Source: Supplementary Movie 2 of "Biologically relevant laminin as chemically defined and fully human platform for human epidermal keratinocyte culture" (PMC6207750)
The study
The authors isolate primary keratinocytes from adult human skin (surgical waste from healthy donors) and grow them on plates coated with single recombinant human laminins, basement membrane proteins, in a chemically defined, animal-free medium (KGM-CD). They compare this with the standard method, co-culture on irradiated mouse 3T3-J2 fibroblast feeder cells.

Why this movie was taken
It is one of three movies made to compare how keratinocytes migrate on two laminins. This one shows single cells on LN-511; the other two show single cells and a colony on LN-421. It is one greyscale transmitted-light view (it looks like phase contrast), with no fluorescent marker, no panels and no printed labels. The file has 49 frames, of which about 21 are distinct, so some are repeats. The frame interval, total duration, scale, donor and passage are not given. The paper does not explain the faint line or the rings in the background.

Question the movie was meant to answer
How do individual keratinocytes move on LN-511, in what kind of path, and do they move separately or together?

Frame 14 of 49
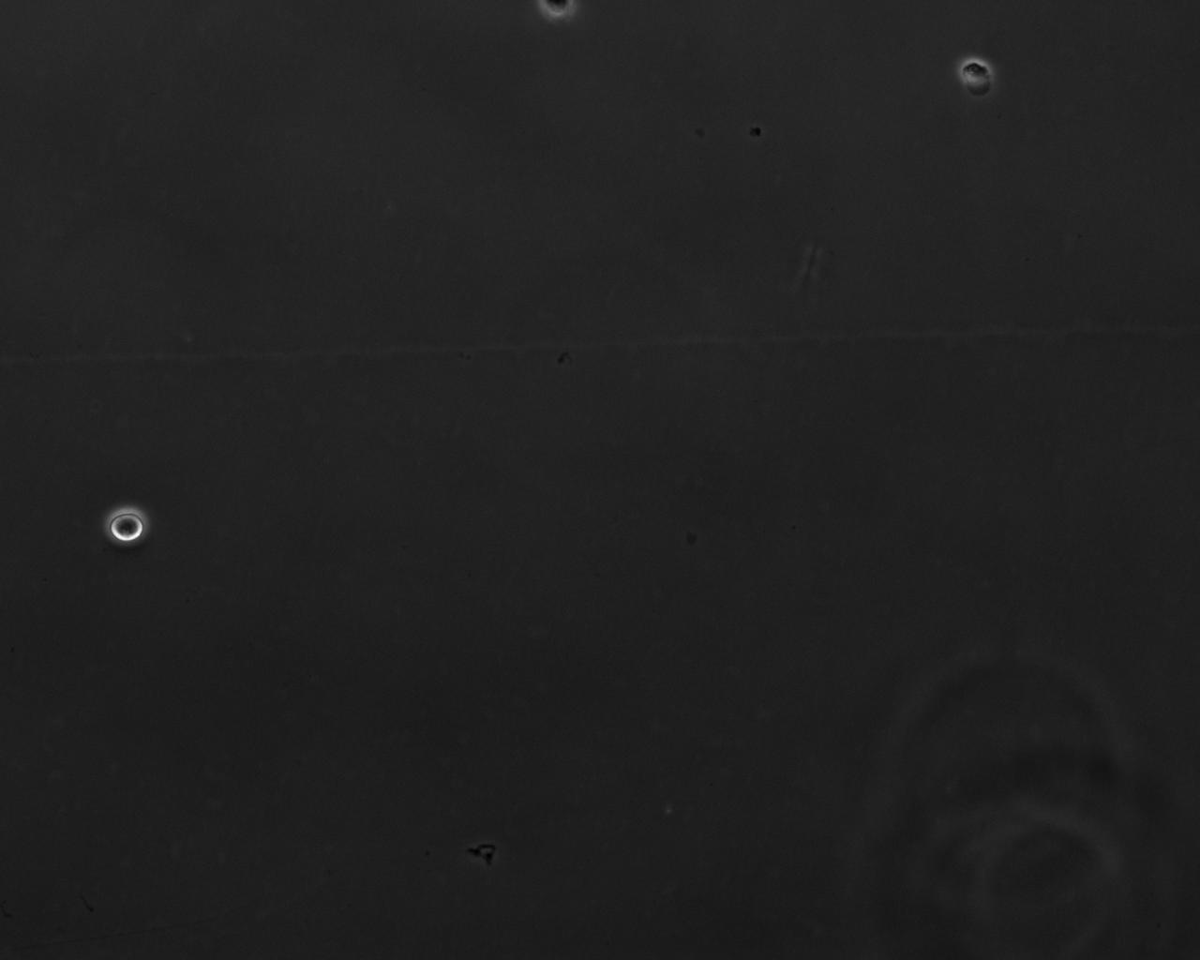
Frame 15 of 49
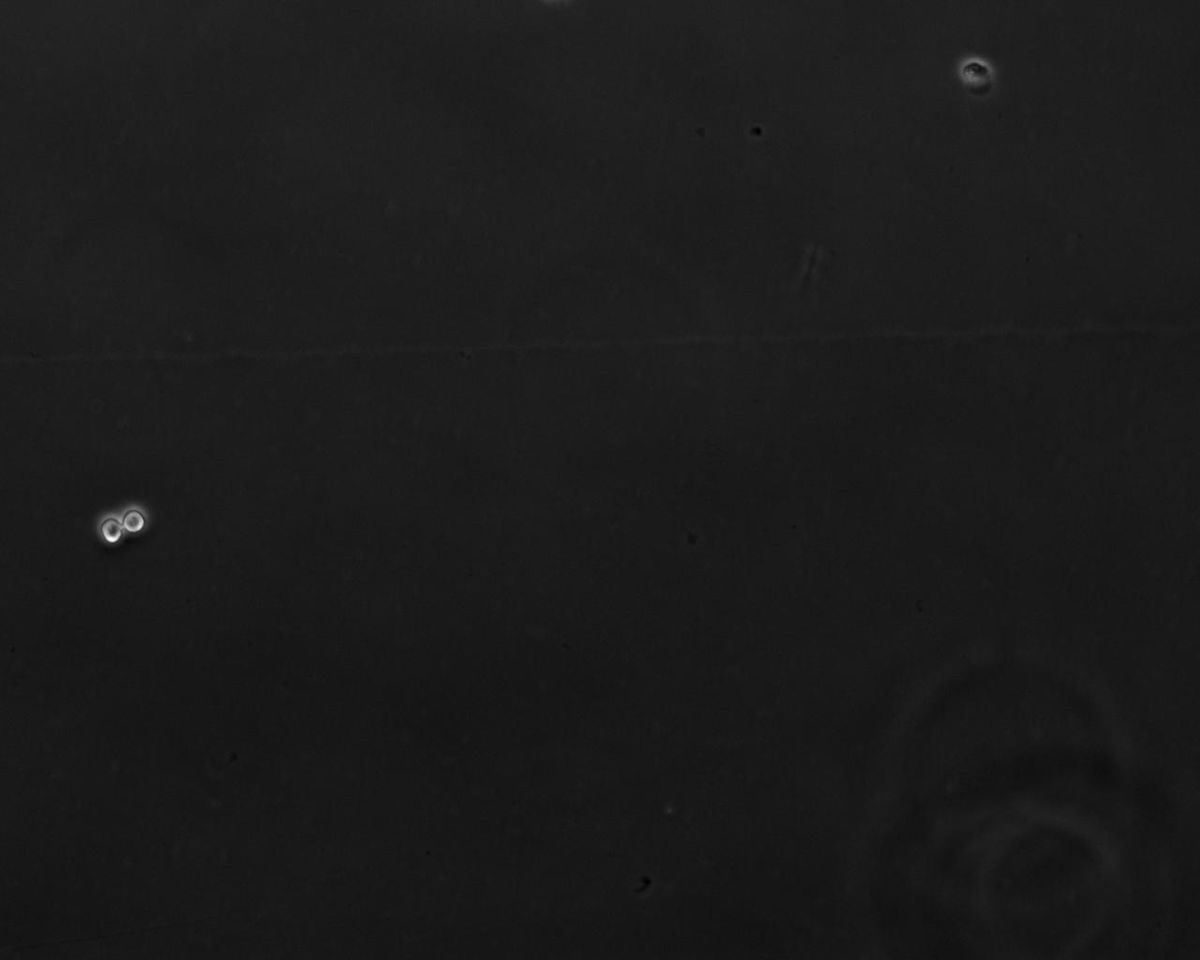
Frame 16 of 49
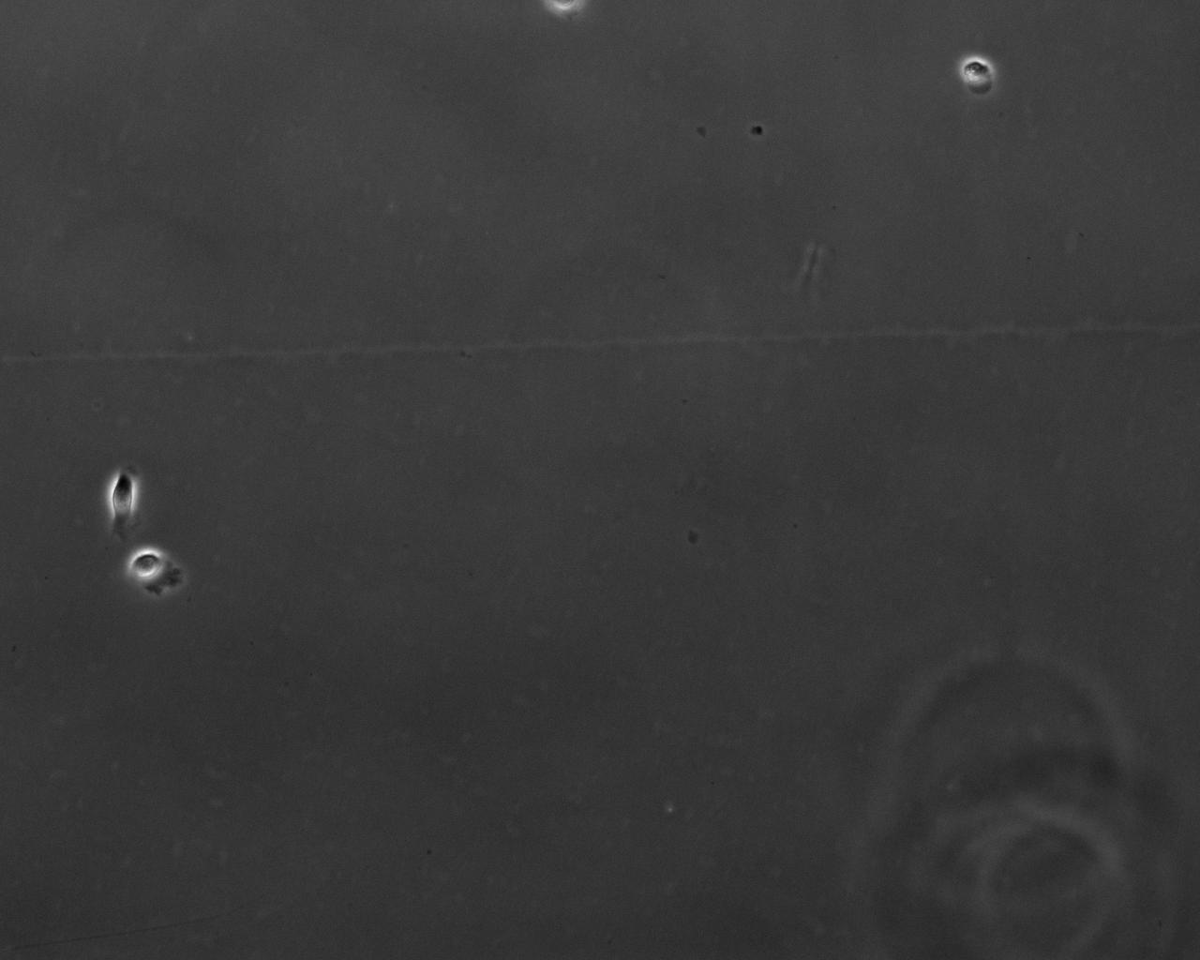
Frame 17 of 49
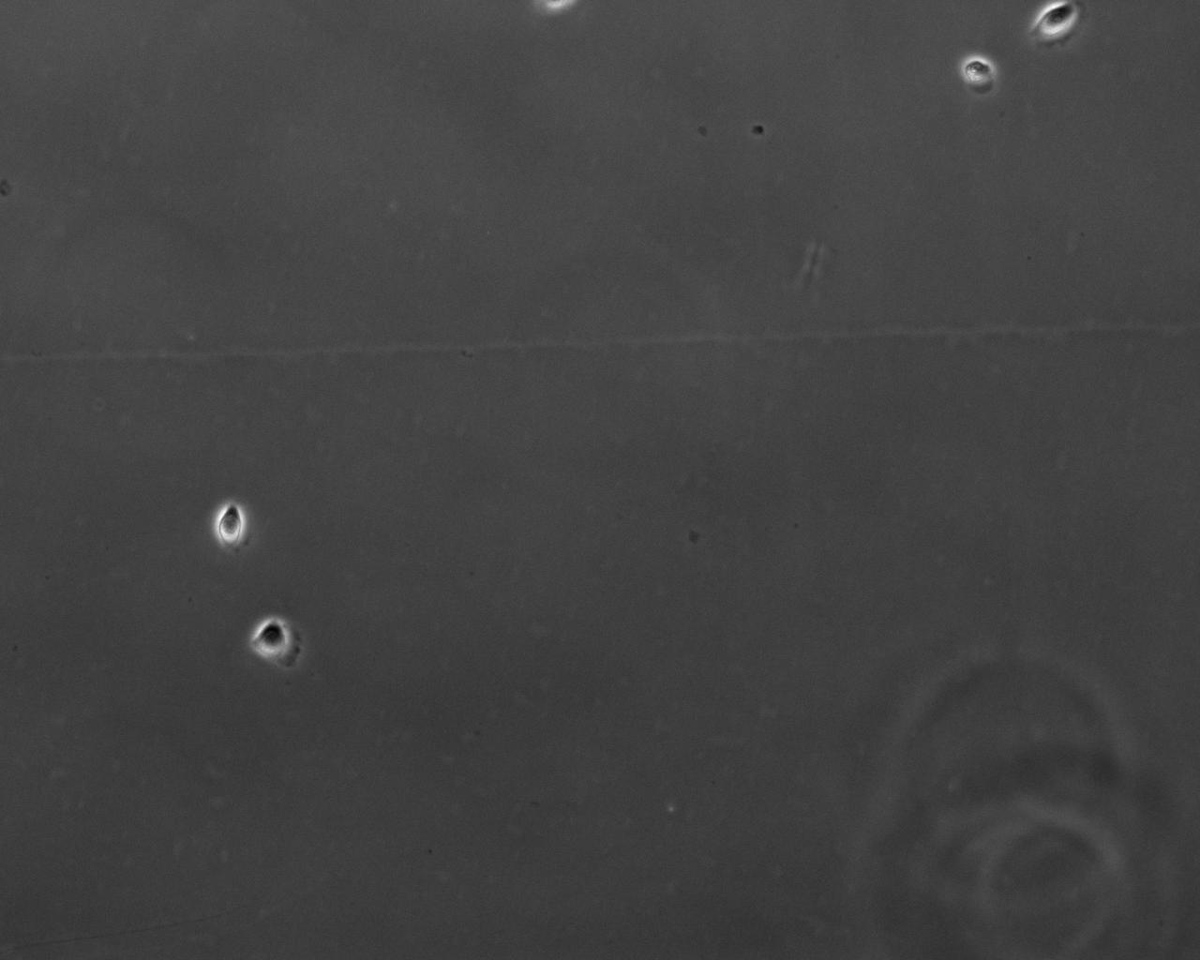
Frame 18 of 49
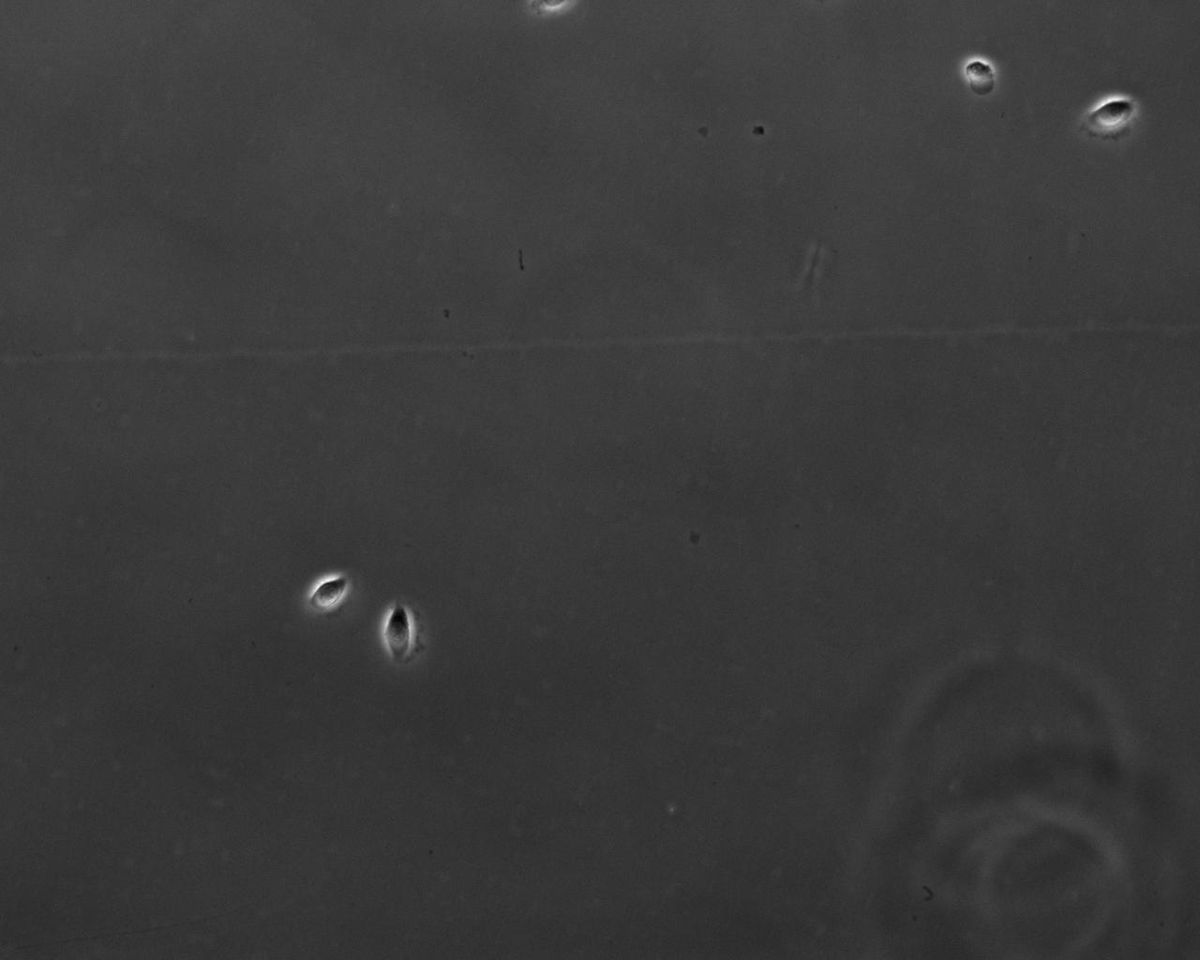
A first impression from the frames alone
Both daughters set off back the way the parent had come. Seen: in frames 12-14 the parent was heading outward toward the near side edge. After division (frame 15), both daughters travelled inward in frames 16-17, by my estimate about 130-170 degrees from the parent's last headings. The upper daughter at frame 17 lies almost on the parent's path between its frame 12 and 13 positions, then leaves that path by frame 18. The notes recorded that the sisters' headings were similar but missed the reversal. Inference: if polarity was inherited, it was inverted. Retraction fibres or matrix left on the parent's rear side could give both daughters a first foothold there. Keratinocytes are known to deposit LN-332 as they crawl, so the cell's own trail may also guide or speed the first step. Chance, or a boundary or cue just outside the view, remains possible with one division.

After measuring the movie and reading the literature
Both daughter cells head back after one division
In the one division filmed among gliding human skin cells, the two daughters first parted sideways and then both crawled off roughly opposite to their parent, but one event cannot tell a rule from chance.

What cannot be tested comes first: the movie holds one division of a gliding keratinocyte on LN-511, so no rule about daughter headings can be drawn, and nothing marks polarity, adhesion fibres or deposited matrix.

In that one division (1 of 1) the observation is real. The parent glided down and left, curved toward the left edge (-150 deg, then +173), was round at frame 14 and a doublet at frame 15. Both daughters (2 of 2) then ran right from frame 16 to 17, at -15 and -31 deg. That is 135 and 119 deg from the parent's heading in frames 12-13, and 172 and 156 deg from frames 13-14. Swapping the sisters leaves 105-175 deg, and background drift is only a few pixels.

Three measurements go against reading more into it. First, the daughters did not set off backward: their first step was sideways, up and down, by 35-46 px. Second, large turns also happen without division. Among unrelated tracks long enough to test, three of four never turned more than 24 deg over three or four steps, but one undivided cell turned 106-111 deg, and 140 over eight. Third, unrelated cells were going right and down at the same time, although cells entering from the top must move down and headings had split by about 107 deg at frame 22.

If rounding simply erases direction, both daughters would point this far back in 12% of divisions, or 35% if sisters share a heading. I judge this the likeliest account, as inference.

The trail idea fits poorly. The upper daughter crosses the parent's path at frame 17 (4 px) and is 111 px away by frame 18; the lower one never runs along it. Keratinocytes on LN-511 do express laminin-332 chains and migrating ones leave laminin-332 behind, but the deposited matrix suppressed migration in the paper I opened. Retraction fibres guide daughters into the mother's footprint in MCF10A cells; that concerns shape, and no fibres are visible here.

On LN-421, at least two divisions gave daughters that stayed paired and rotated, from parents that hardly travelled; the colony movie is too dense. Neither tests the claim.

The source paper says only that LN-511 cells move independently and directedly. Its four figures, Methods and the supplements examined do not report daughter headings.

Verdict: a measurable turn-back in one division; cause unknown, chance sufficient.

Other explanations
1. Shared cue acting on all cells (about 20%). For: unrelated cells in frames 17-22 also went right and down (-38 to -73 deg); resultant 0.90-0.94 for steps starting at frames 17-20, with 3-4 tracks, against 0.13-0.14 in frames 1-3. Against: two tracks are the sisters; cells entering at the top must move down; at frame 22 headings differ by about 107 deg. 2. Memory in retraction fibres or rear adhesions (about 12%). For: retraction fibres guide daughter respreading in other cells (PMC7614879). Against: no fibres visible at this resolution; first step sideways; the published memory is of shape. 3. Guidance by the parent's laminin-332 trail (about 5%). For: keratinocytes leave it on their trails (PMC3341393), laminin-332 chain genes are expressed on LN-511 (Fig. 3a), MDCK cells are drawn to their footprints. Against: path crossed, not followed; 108-144 px/frame off the path; the deposited matrix suppressed migration in PMC3341393. 4. Drift or identity error (about 3%): contradicted by checks.

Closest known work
Nearest opened: PMC7614879, retraction fibres as a memory guiding MCF10A daughters back into the mother's footprint. Same: the mother's attachment steers daughters. Different: respreading and shape, not later travel; no heading reversal in passages read. PMC8257581 (opened): MDCK cells deposit footprints and reverse polarity at the footprint's edge; division was blocked. PMC3341393 (opened): migrating human keratinocytes leave laminin-332; deposited matrix suppresses migration; no division in passages read. PMC10881163 (not opened; abstract only): persistent keratinocyte migration with stable front and rear. Left as new: one description of both daughters of a gliding keratinocyte heading back; ten searches returned no paper measuring this, which is not proof of absence.

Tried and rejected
Drift and sister swap do not explain it. Trail-following rejected on distance. A strict field-wide heading rejected at frame 22; a weak shared bias is kept. My earlier statement that the turn goes with division rather than ordinary wandering is withdrawn: the earlier baseline pooled the parent's and daughters' own tracks, and without them one undivided cell still turns 106-111 deg over 3-4 steps and 140 over 8. No other LN-511 division seen in frames viewed.

